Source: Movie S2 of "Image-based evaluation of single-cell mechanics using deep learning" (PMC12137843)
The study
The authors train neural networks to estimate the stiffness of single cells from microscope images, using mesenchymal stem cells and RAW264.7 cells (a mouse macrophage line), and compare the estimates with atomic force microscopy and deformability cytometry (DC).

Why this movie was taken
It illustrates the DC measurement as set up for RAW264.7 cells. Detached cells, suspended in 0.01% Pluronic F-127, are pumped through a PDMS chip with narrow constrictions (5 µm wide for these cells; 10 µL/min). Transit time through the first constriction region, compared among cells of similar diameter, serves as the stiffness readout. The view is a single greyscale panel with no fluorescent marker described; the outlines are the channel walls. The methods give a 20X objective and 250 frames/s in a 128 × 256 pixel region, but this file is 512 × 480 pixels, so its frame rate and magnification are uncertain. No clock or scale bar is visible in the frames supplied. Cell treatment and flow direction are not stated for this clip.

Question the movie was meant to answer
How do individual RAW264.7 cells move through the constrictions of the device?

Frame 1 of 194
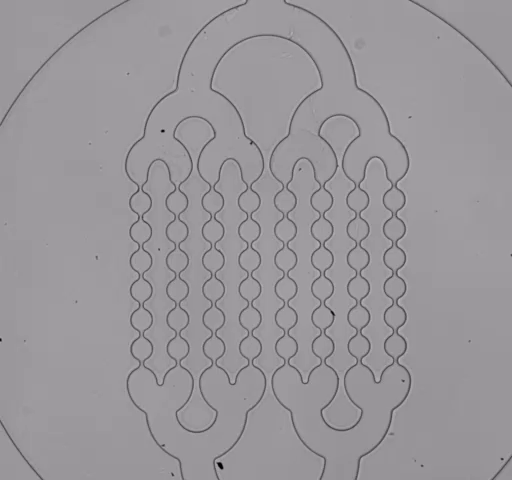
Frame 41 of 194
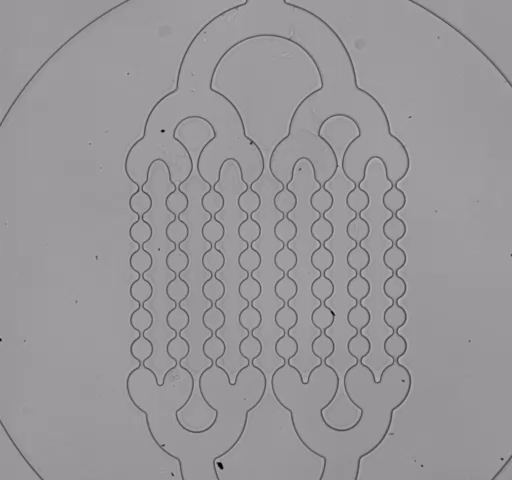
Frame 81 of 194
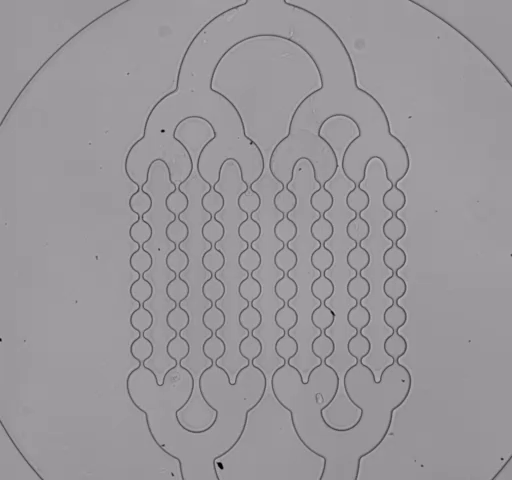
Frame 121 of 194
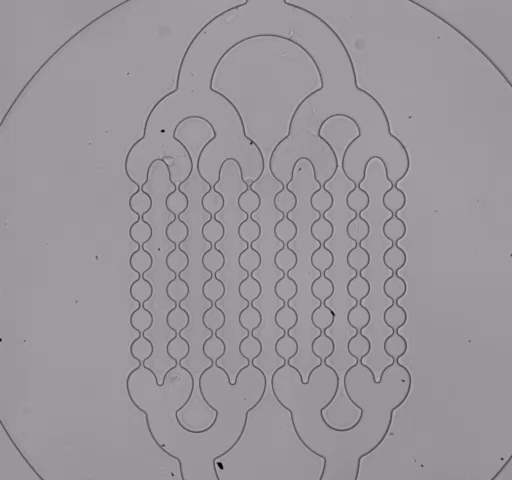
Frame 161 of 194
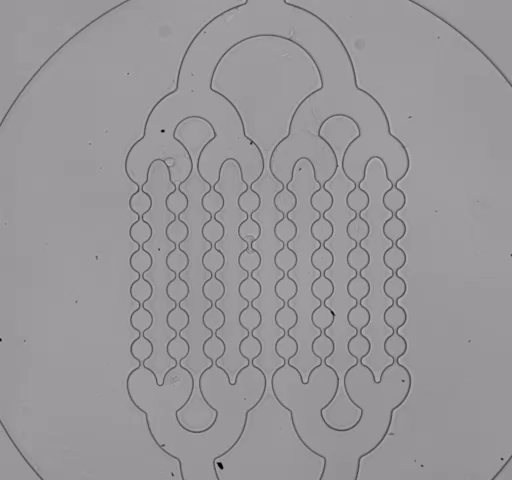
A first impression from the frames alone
A 23-frame block at the first neck, then later necks of nominally similar width passed in a few frames. Notes from the full movie: this cell sat at the first neck for frames 131-153 while a downstream lobe slowly grew, popped through at 154, needed about three frames at the second neck, and had left the lane by 166. Frame 161 shows it as a dumbbell across the third neck, so it still had to deform strongly there. Slow lobe growth followed by sudden release looks like creep up to a threshold. It is about a fifth broader than most cells, but size alone does not explain why later necks were so much faster. Inference: the first squeeze softened the cortex, detached membrane from cortex, or left the nucleus reshaped although the outline looked round. Alternatives are a change in lane pressure, entry momentum, or a slightly narrower first neck.

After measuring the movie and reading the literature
First squeeze slow, later squeezes mostly quick
A macrophage pumped through seven narrow gaps stuck at the first for 23 video frames and cleared the rest in about 12; most cells with a clear stall in this film show the same order, and cells leave the gaps still stretched, but why the later gaps are faster is not settled.

My direct test of the favoured explanation did not support it: over 31 views of cells in chambers, neither width (p=0.10) nor aspect ratio (p=0.84) predicted the wait at the next neck. The mechanism therefore stays open; the event itself does not.

A macrophage in lane 4 plugs the first neck for frames 131-153, bulges slowly through, pops out at 154, takes three frames at the second neck and five at the third, and clears the last four in about three. The bulge advances at about 0.23 pixels per frame and speeds up over the last seven or so frames to 0.77, so release looks like the end of continuous draining. No visible unplugging elsewhere coincides with it, though pressure was not recorded.

Of nine cells in this film with a stall of at least three frames at either of the first two necks, eight waited longer at the first (hand-scored). Two cells break a simple rule: one waits longer at neck two, and one waits seven frames at neck one but at least eight at neck five, where the film ends.

Neck width is a real but partial factor. This lane's first neck is its narrowest, about 11% below the second, which corrects the first reader. Yet necks four and five are nearly as narrow and were passed at once, and in three other lanes the second neck is narrower but quicker. Size is unresolved: area puts the cell mid-range, its outline looks among the larger ones.

Cells do carry a trace of the squeezes. They are more elongated in the outlet than in the inlet, median aspect 1.46 in 17 detections against 1.25 in 30 (p=0.03). A cell still stretched should need less deforming at the next neck, and an earlier study found no second-entry effect when recovery was complete. By eye, clear rods passed quickly, but several broad cells did too, and fast cells blur into streaks. The focus cell looked round between necks yet passed far faster than at first. I therefore give incomplete recovery about 45%, lasting cortical or nuclear change about 25%, and divide the rest between neck width and flow. No actin, DNA or bead data exist to decide.

The stem-cell movie, with fouled necks, does not repeat the pattern. The source paper uses first-neck transit as its readout; I found no later-neck comparison, and Fig. S5 could not be opened. This is a modest, uncontrolled case of a known kind.

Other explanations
1. Lasting softening, cortex detachment or nuclear reshaping: about 25%. For: round outline at 154 and 158 yet much faster than at neck 1. Against as a simple lasting change: neck 3 slower than neck 2 (1 cell), restall at neck 5 (1 cell), slower second neck (1 cell). No label, so untested.
2. Narrower first neck: about 15% as main cause in this lane, likely a contributor. For: about 11% narrower than neck 2. Against: necks 4-5 nearly as narrow; 3 other lanes (one clear stalled cell each) have a narrower but faster neck 2. Height unseen; pixel aliasing may bias widths.
3. Flow or pressure change, roof friction, entry geometry (wide reservoir into neck 1): about 15%. For: a free cell in lane 6 drifted only a few px per frame at 134-136, so local flow or friction does vary. Against for frame 154: lobe speed rose over several frames first and no visible plug elsewhere cleared then. No pressure or bead record.
4. Momentum: under 2% (established knowledge, viscous flow).
5. Codec or splice artefact: rejected; frame-difference jumps are only at 41, 81, 121, 161.

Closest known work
Nearest opened: PMC4778142 (passages). Two constrictions in series, HL60 cells; after complete recovery in a long serpentine, second entry time was unaffected by the first. Same: serial squeezes, entry times compared. Differs: full recovery there, about one frame here. What is left as new is only a small, uncontrolled example in RAW264.7 cells of the short-recovery case, with two exceptions.
PMC13303521 (passages): red cells recover shape more slowly after longer load. Differs: red cells, no serial necks.
PMC10539402 (passages): parallel constriction cytometer; no first-versus-later comparison in the passages read.
From memory, not opened, leads only: Mak and Erickson 2013 (faster transit after the first serial constriction); Yap and Kamm 2005 (neutrophil softening). Lange 2015, cited by the source, was not found in the search.

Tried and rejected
Chamber shape as predictor of next dwell: tested, not supported (rho 0.30, p=0.10; aspect rho 0.04, p=0.84). Codec or splice jump. Neck width as sole cause. Size as sole cause: unresolved for this cell. Visible unplugging at 154: none. Pure power-law creep: poor fit. Movie S1 as a control: fouled. Wall drift was judged by eye only.

